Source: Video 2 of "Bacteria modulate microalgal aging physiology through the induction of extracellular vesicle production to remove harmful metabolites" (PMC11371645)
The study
The authors grow the bloom-forming marine diatom Coscinodiscus radiatus until silicate runs out, move cells to fresh medium, and study aging, regrowth, extracellular vesicles and the influence of bacteria and metabolites. "Young" cultures are dividing and mostly light yellow; "old" cultures have stopped dividing and are mostly dark brown.

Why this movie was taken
It belongs to tests of the amino acid methionine on young and old cells. Cells were given 50 µM methionine and filmed for 14 h. This is colour transmitted-light microscopy without fluorescent markers; brown and yellow are the cells' own pigmentation. One field is shown, with no clock or treatment label. The red scale bar appears to read 100 µm. Whether this field is young or old cells is not stated, nor is the frame interval (109 frames in the file). The authors count a live cell as vesicle-producing when vesicles are attached to it or surround it.

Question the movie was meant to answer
How do the cells, and any vesicles around them, change over the hours after methionine is added?

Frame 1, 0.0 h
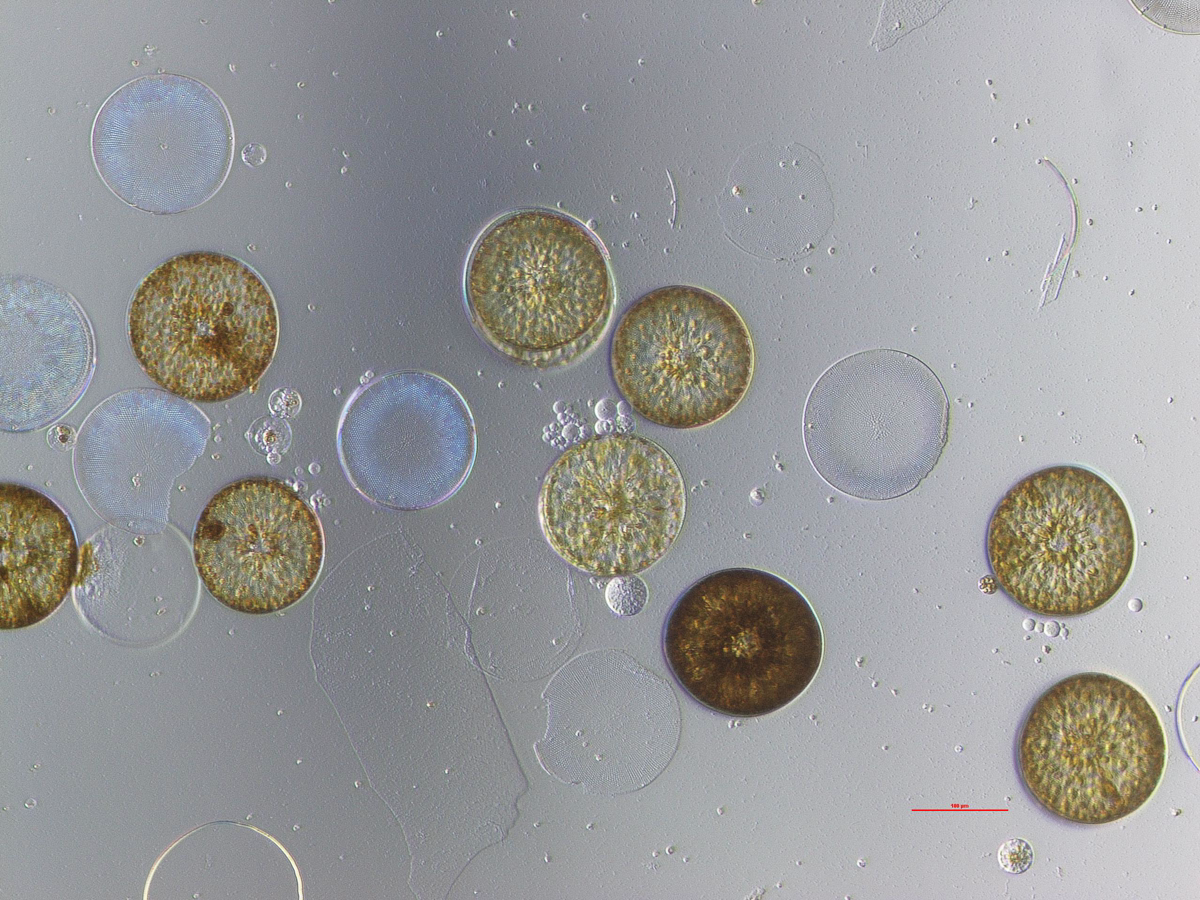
Each *Coscinodiscus radiatus* cell lives inside a silica box of two perforated valves joined by girdle bands. A thin layer of cytoplasm carrying many small plastids lines the wall around a large vacuole, with strands usually running to the nucleus. Fucoxanthin and chlorophyll in the plastids give the brown to yellow tint. Division requires silicate for new valves, so a culture that exhausts it stops dividing and ages. The experiment asks whether methionine, an amino acid that bacteria could also supply or consume, alters the cells' condition or their release of vesicles.

At the start, nine pigmented discs, roughly 135–165 µm across, share the field with many empty or broken valves, the silica left by dead cells. A pigmented crescent protrudes from beneath the upper central disc, so it may be two stacked cells. Most living cells are brown with radially arranged plastids, one is very dark and densely filled, and one is paler and yellower. This mixture and the many empty valves suggest an older culture, but do not prove it.

Vesicles are already present, so methionine need not have triggered them. They cluster against the pale cell, including one about 45 µm wide, and lie beside several others. Most are clear or granular, but a few hold brown bodies, possibly plastid material. The cell cut by the left edge has a brown mass outside its rim, with a granular film on the neighbouring empty valve, probably contents lost before filming. For most vesicles the source cannot be told from one frame.

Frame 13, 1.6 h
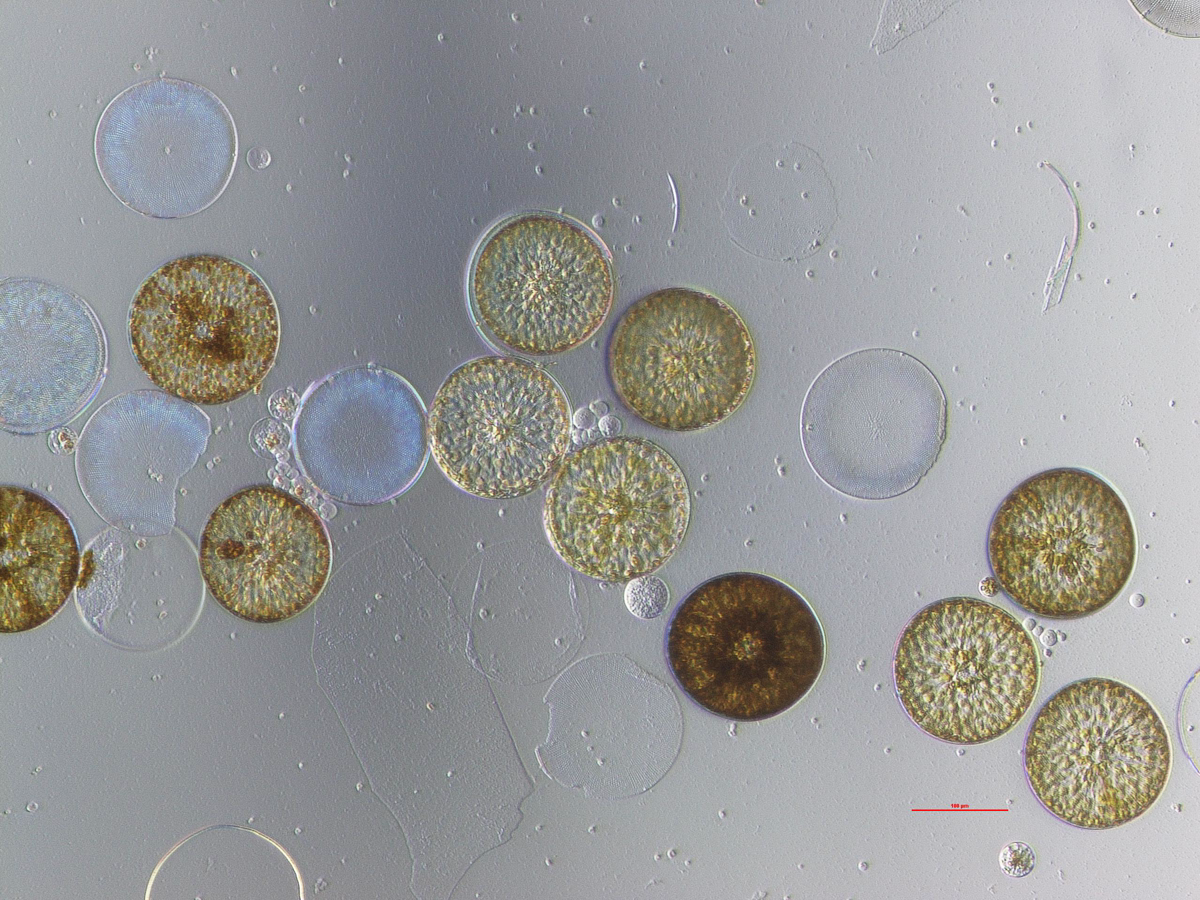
Two sets of *Coscinodiscus* cells separate, most likely sister cells finishing division. Beneath the upper central cell, the partner that showed as a crescent slips out abruptly: the centres go from about 15–20 to 115 µm apart between 0.1 and 0.3 h, creep until 0.9 h, and clear in a second step by 1.0 h. Near the right edge, an apparently single disc shows a 25 µm offset at 1.4 h and two fully separate cells by 1.6 h. Diatom sisters form back to back inside the parental girdle and part when it releases them. Centric diatoms build the new valves only after cytokinesis [PMC6124563], so cytokinesis probably preceded filming and methionine need not have triggered it. In the second pair the partners match in diameter, and the undivided disc absorbed about twice as much blue light as either sister, as expected for two stacked plastid layers.

The field therefore holds at least eleven living cells. Separation by itself does not show a young culture, because sister pairs also part in the authors' companion movie of old cells.

No vesicle release is evident. The first emerging cell slides over part of the central vesicle cluster and displaces an empty valve toward the left-hand vesicles, so vesicles can come to lie beside cells that did not make them. The upper left brown cell begins to gather plastids into a dark central mass.

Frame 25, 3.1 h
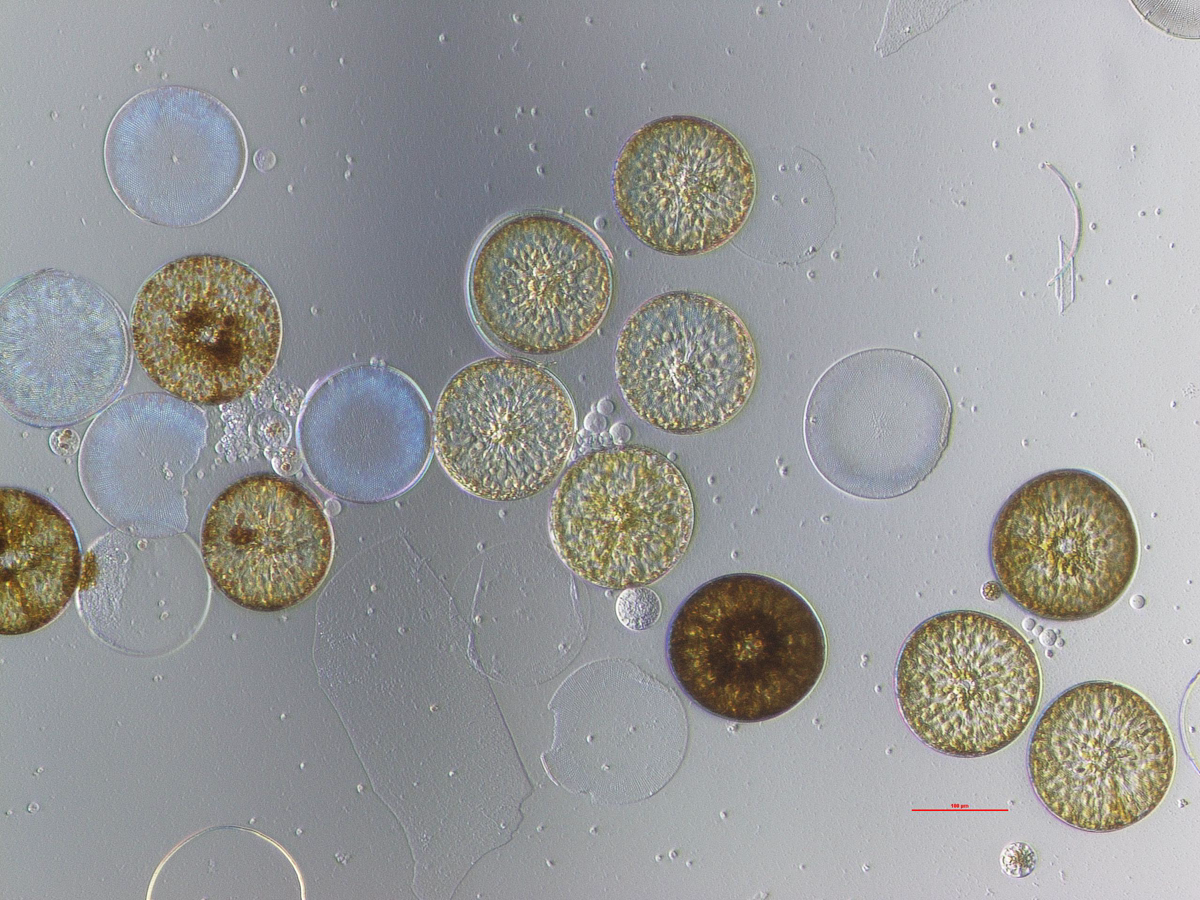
A third *Coscinodiscus* pair comes apart, raising the count to twelve living cells. The brown cell beside the upper central one proves to be two equal-sized discs. It is a single disc at 1.9 h, shows a centre offset of about 42 µm by 2.1 h, creeps only to about 50 µm by 2.3 h, and is fully apart by 2.5 h. Release thus takes two abrupt slips with a pause between, probably as successive girdle contacts give way. Where the discs overlap they stay brown while the exposed parts are pale, supporting stacked plastid layers as the cause of the earlier tint. The clear offset rim that stays around the upper central cell after its sister has left is probably its own valve or retained girdle.

The upper left brown cell probably sheds vesicles over about an hour. From 1.9 h, fine clear granules and small bodies appear along the part of its rim facing the left-hand vesicles, bunch up beside it by 2.5 h, and fill much of the gap by 3.1 h. The older brown-holding vesicles stay intact nearby, so their breakup does not explain the new material; drift from beneath the cell remains possible. Over the same time its dark plastid mass enlarges, from about 700 to 1,200 µm². Gradual shedding alongside internal rearrangement suggests that this cell is stressed, though which causes which is unknown.

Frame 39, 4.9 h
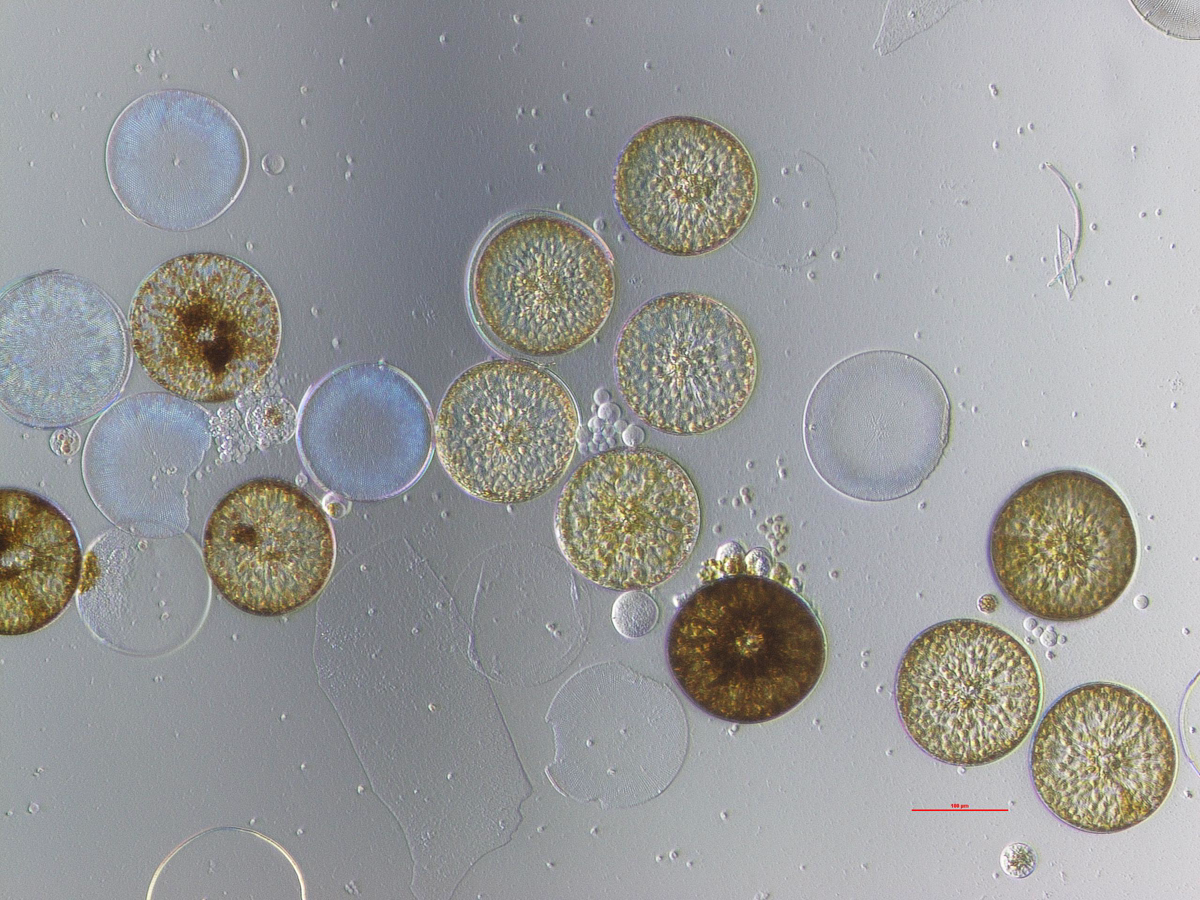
The very dark *Coscinodiscus* cell expels part of its contents in the most sudden release so far. Its rim is clean at 3.6 h, but by 3.8 h one clear bleb of about 25–30 µm and clumps of yellow-brown bodies crowd one side, with small fragments scattered up to about 95 µm beyond. A second large clear bleb rises from among the brown bodies by 4.9 h, so a burst is followed by slower swelling or filling. The frustule keeps its outline, so material probably escaped through a gap in the girdle, driven by turgor. The tint suggests that plastid-bearing cytoplasm left too. The cell stays dark and full, so vesicle release by a live cell and early lysis both remain possible. One such event cannot implicate methionine.

Beside the upper left cell, small clear bodies keep filling the gap until about 3.8 h. There, three brown-holding vesicles become two at 3.5 h and one by 4.0 h. The survivor grows from about 44 to 50 to 54 µm, close to the summed volumes of the partners each time, so fusion is the likely cause. The cell's dark plastid mass stretches toward its rim at 3.8–4.1 h and then draws back, suggesting active cytoplasmic transport. By 3.9 h a brown-holding vesicle also appears beside the lower brown cell, of unclear origin. No further sisters separate.

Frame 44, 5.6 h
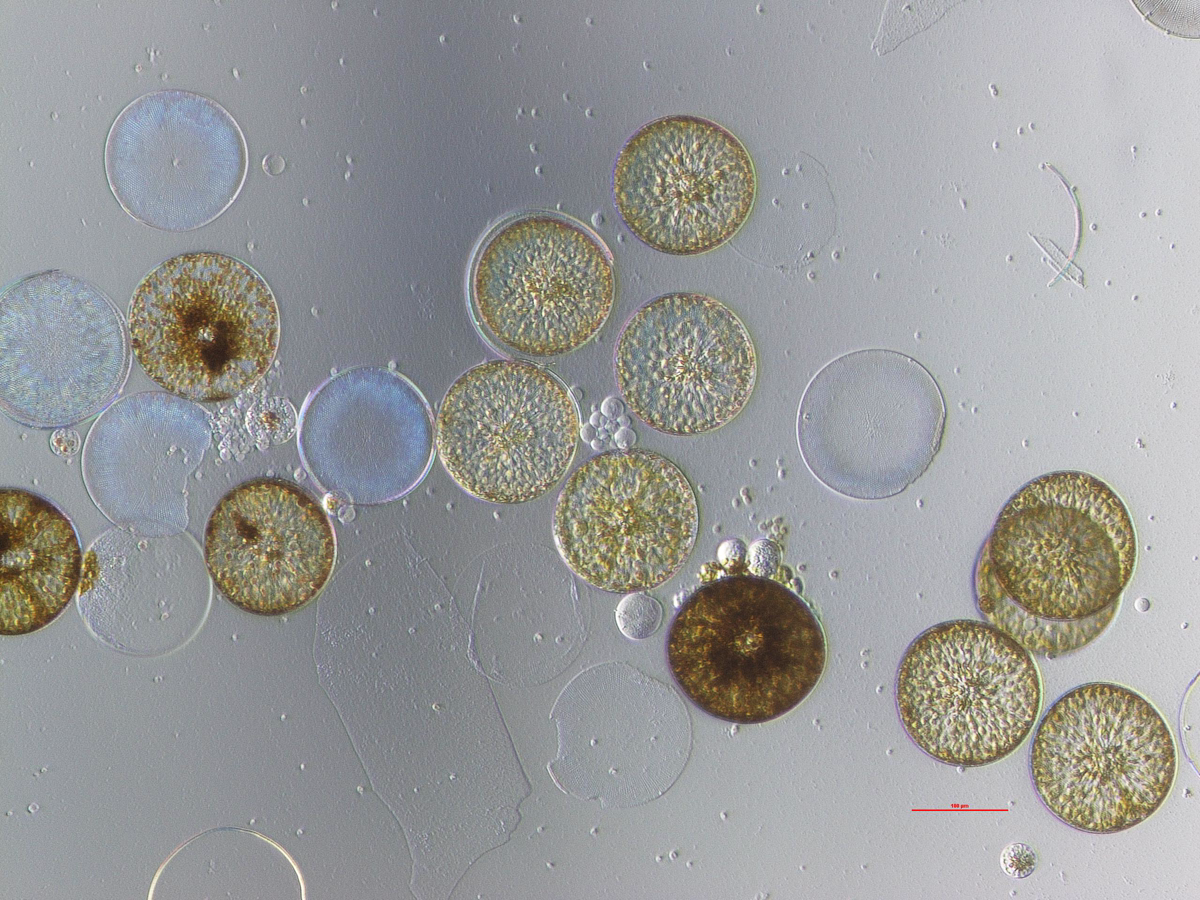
A fourth *Coscinodiscus* pair comes apart, bringing the count to thirteen living cells. The brown cell nearest the right edge is still one disc at 5.3 h, but by 5.4 h an equal-sized sister has slipped out by about 37 µm, a quarter of a diameter. The pair then barely moves through 5.6 h, repeating the fast first slip and pause of the third pair. Probably the girdle gave way suddenly, and remaining girdle contact or the neighbouring cell that the sister now meets holds it. The overlap stays brown while the exposed crescents are pale, again from stacked plastid layers. Division probably began before filming, so methionine's role is open.

The sister slides across a small vesicle group. A brown body and a few clear ones remain at its margin, so the rest were probably covered, not lost.

At the very dark cell, the two largest clear blebs become somewhat rounder and larger, perhaps by osmotic swelling or fusion, without another burst.

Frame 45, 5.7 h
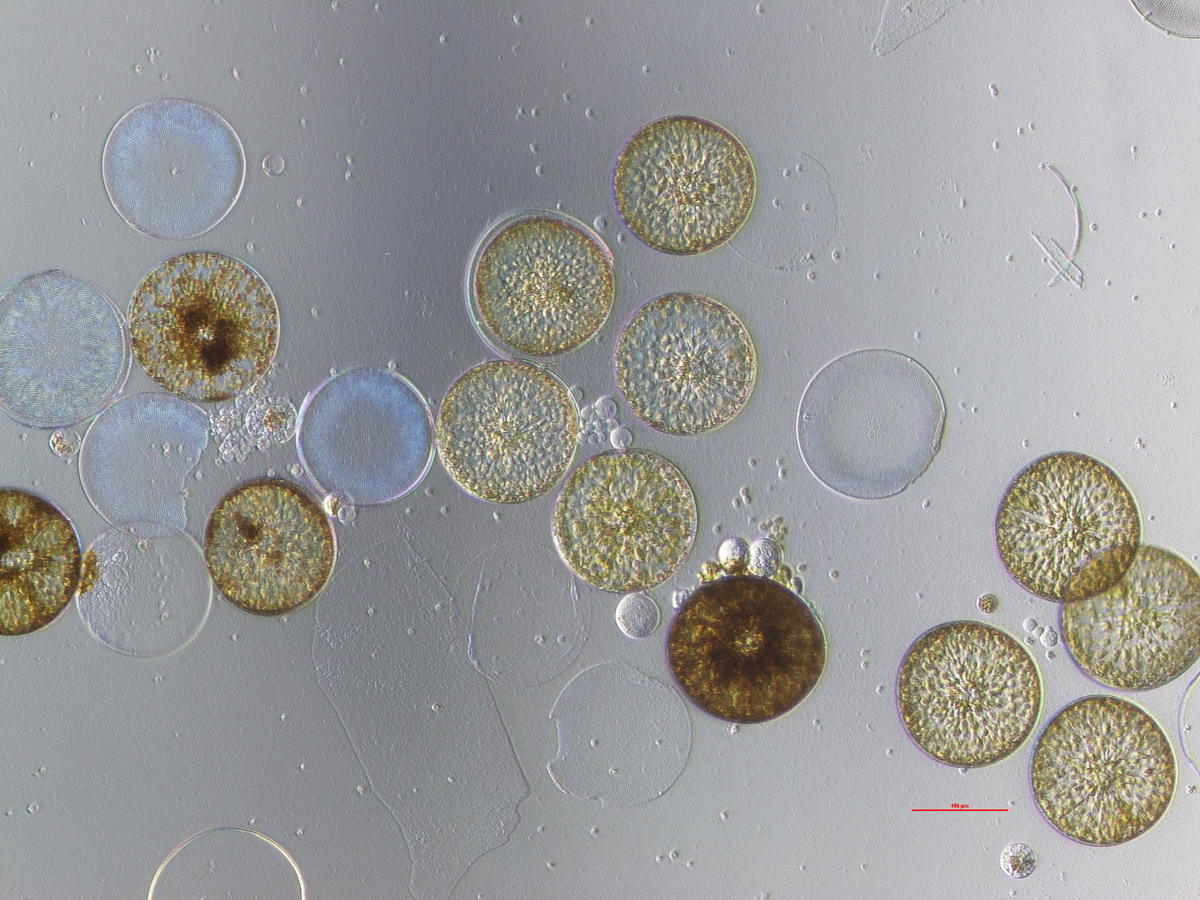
The fourth *Coscinodiscus* pair makes a second fast slip and is now almost apart. The sister centres move from roughly 40 to 115 µm apart, leaving only a narrow brown overlap. The lower sister apparently swings across to the outer side, and the cell beneath it shifts by about 12 µm while the left-hand neighbour stays put. The pause at 5.6 h was therefore temporary, and release is stepwise as in the third pair, probably as successive girdle contacts let go. Centric diatoms lack the raphe used for gliding, so stored tension or water movement is a likelier driver than locomotion. Both sisters keep well-spread plastids.

Their departure uncovers the brown body and several clear vesicles, confirming that they had been hidden, while the lower sister now overlaps a vesicle on the other side. Changing neighbours again make vesicle origin uncertain.

The central vesicle cluster only rearranges slightly, with no clear loss of vesicles. The very dark cell shows no new burst.

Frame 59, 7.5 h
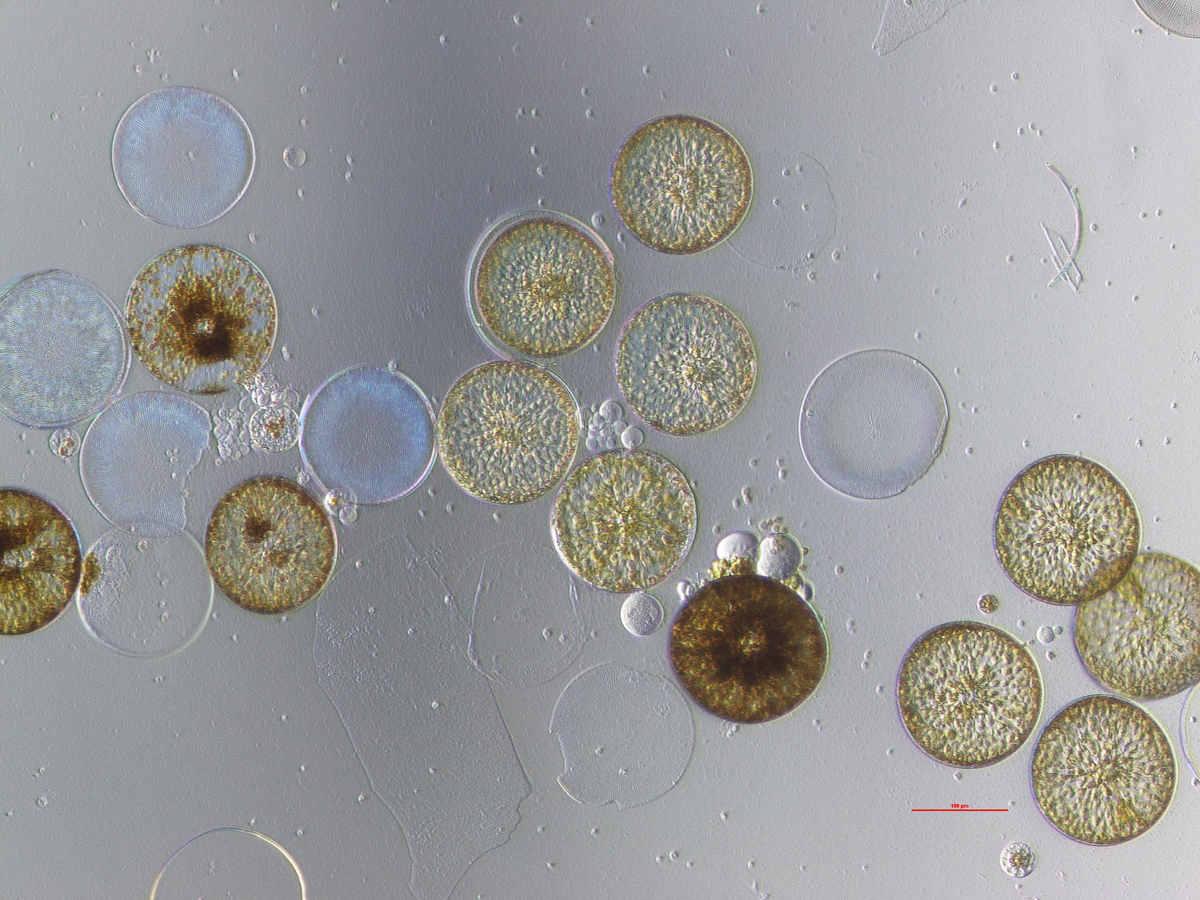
Vesicles already in the field coarsen and some enlarge, without another obvious burst. On the very dark *Coscinodiscus* cell, the two main blebs grow gradually from about 33–37 to 44–48 µm, a two- to threefold gain in volume. Osmotic water uptake, fusion with smaller blebs or continued filling from the cell could each do this. In the left cluster, the brown-holding vesicle stays near 50–54 µm, but from about 6.5 h larger clear bodies appear between it and the upper left cell, by fusion of the small ones, swelling or further shedding. Near the fourth pair, several small vesicles reduce to about two, by fusion or bursting. The isolated vesicle below the pale cell keeps its size, so a general osmotic change in the medium is less likely.

The upper left brown cell draws more plastids toward its centre, opening bare patches near the rim. This continues a trend present since filming began and probably reflects cytoskeletal transport during stress or under prolonged illumination, though preparation for division is possible. The fourth pair only creeps apart, by about 10–15 µm, and still overlaps slightly, so its release has slowed again.

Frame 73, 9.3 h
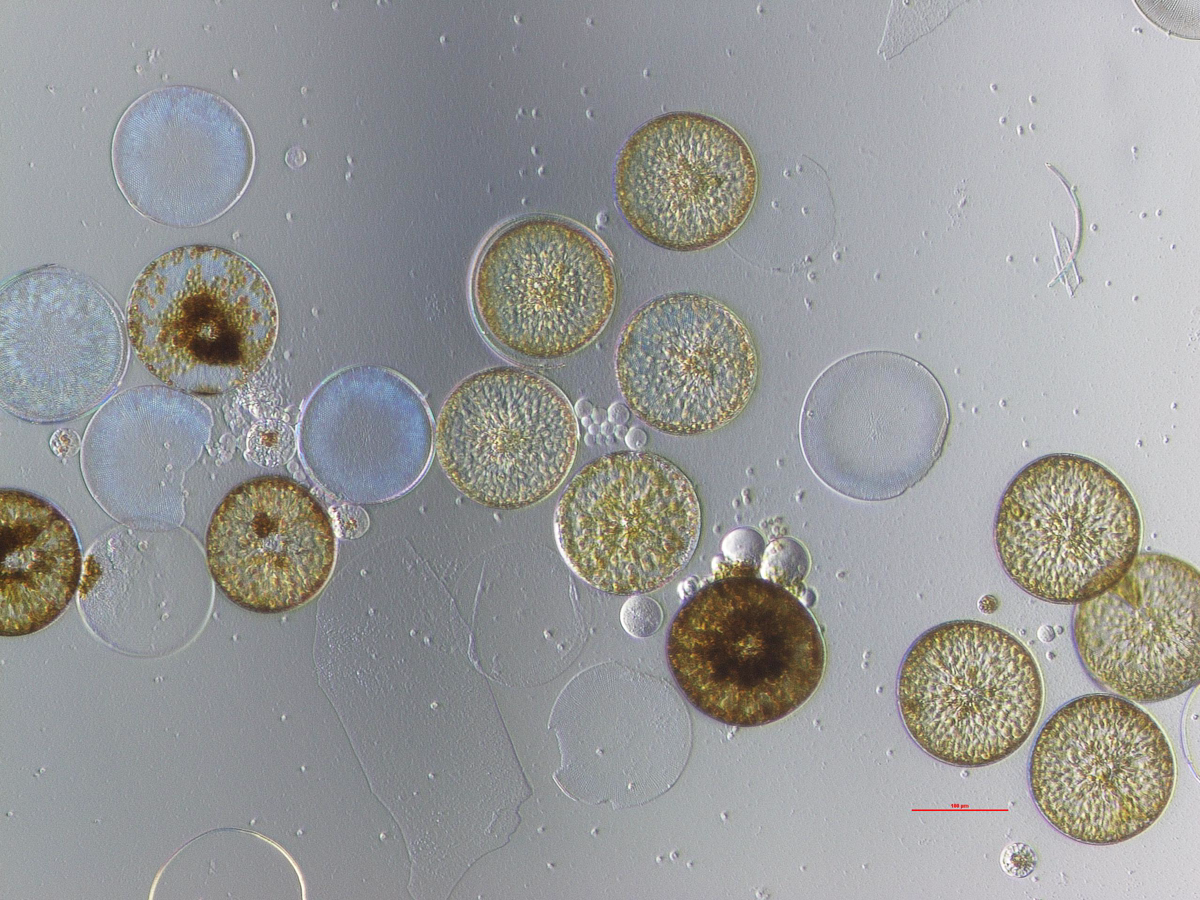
The vesicles beside the upper left *Coscinodiscus* cell persist while their make-up changes, so the released material is not simply breaking down. The brown-holding vesicle keeps a crisp outline and a diameter near 50 µm around its reddish-brown bodies. Bright clear vesicles stay packed between it and the cell, and from about 8 h fine granules spread along the cell's rim there, either new shedding or breakup of small vesicles. Farther out, many small clear bodies give way by 9.1 h to fewer, larger ones, probably by fusion.

A row of small vesicles emerges in the gap between the lower brown cell and the displaced empty valve at 8.0–8.3 h. That cell may be shedding them, or they may slide out from under it or the valve. The larger brown-holding vesicle beside it grows as its clear neighbour disappears from view, probably by fusion. The central vesicles persist while spreading apart.

The upper left cell continues to gather plastids, and its dark mass reaches about 2,500 µm² by 8.4 h and then levels off. Persistence over hours favours stress-linked reorganization, though a reversible response remains possible. The very dark cell's main blebs grow only a few micrometres more, suggesting that swelling or filling is slowing. No new burst or sister separation occurs, and the paler cells keep well-spread plastids.

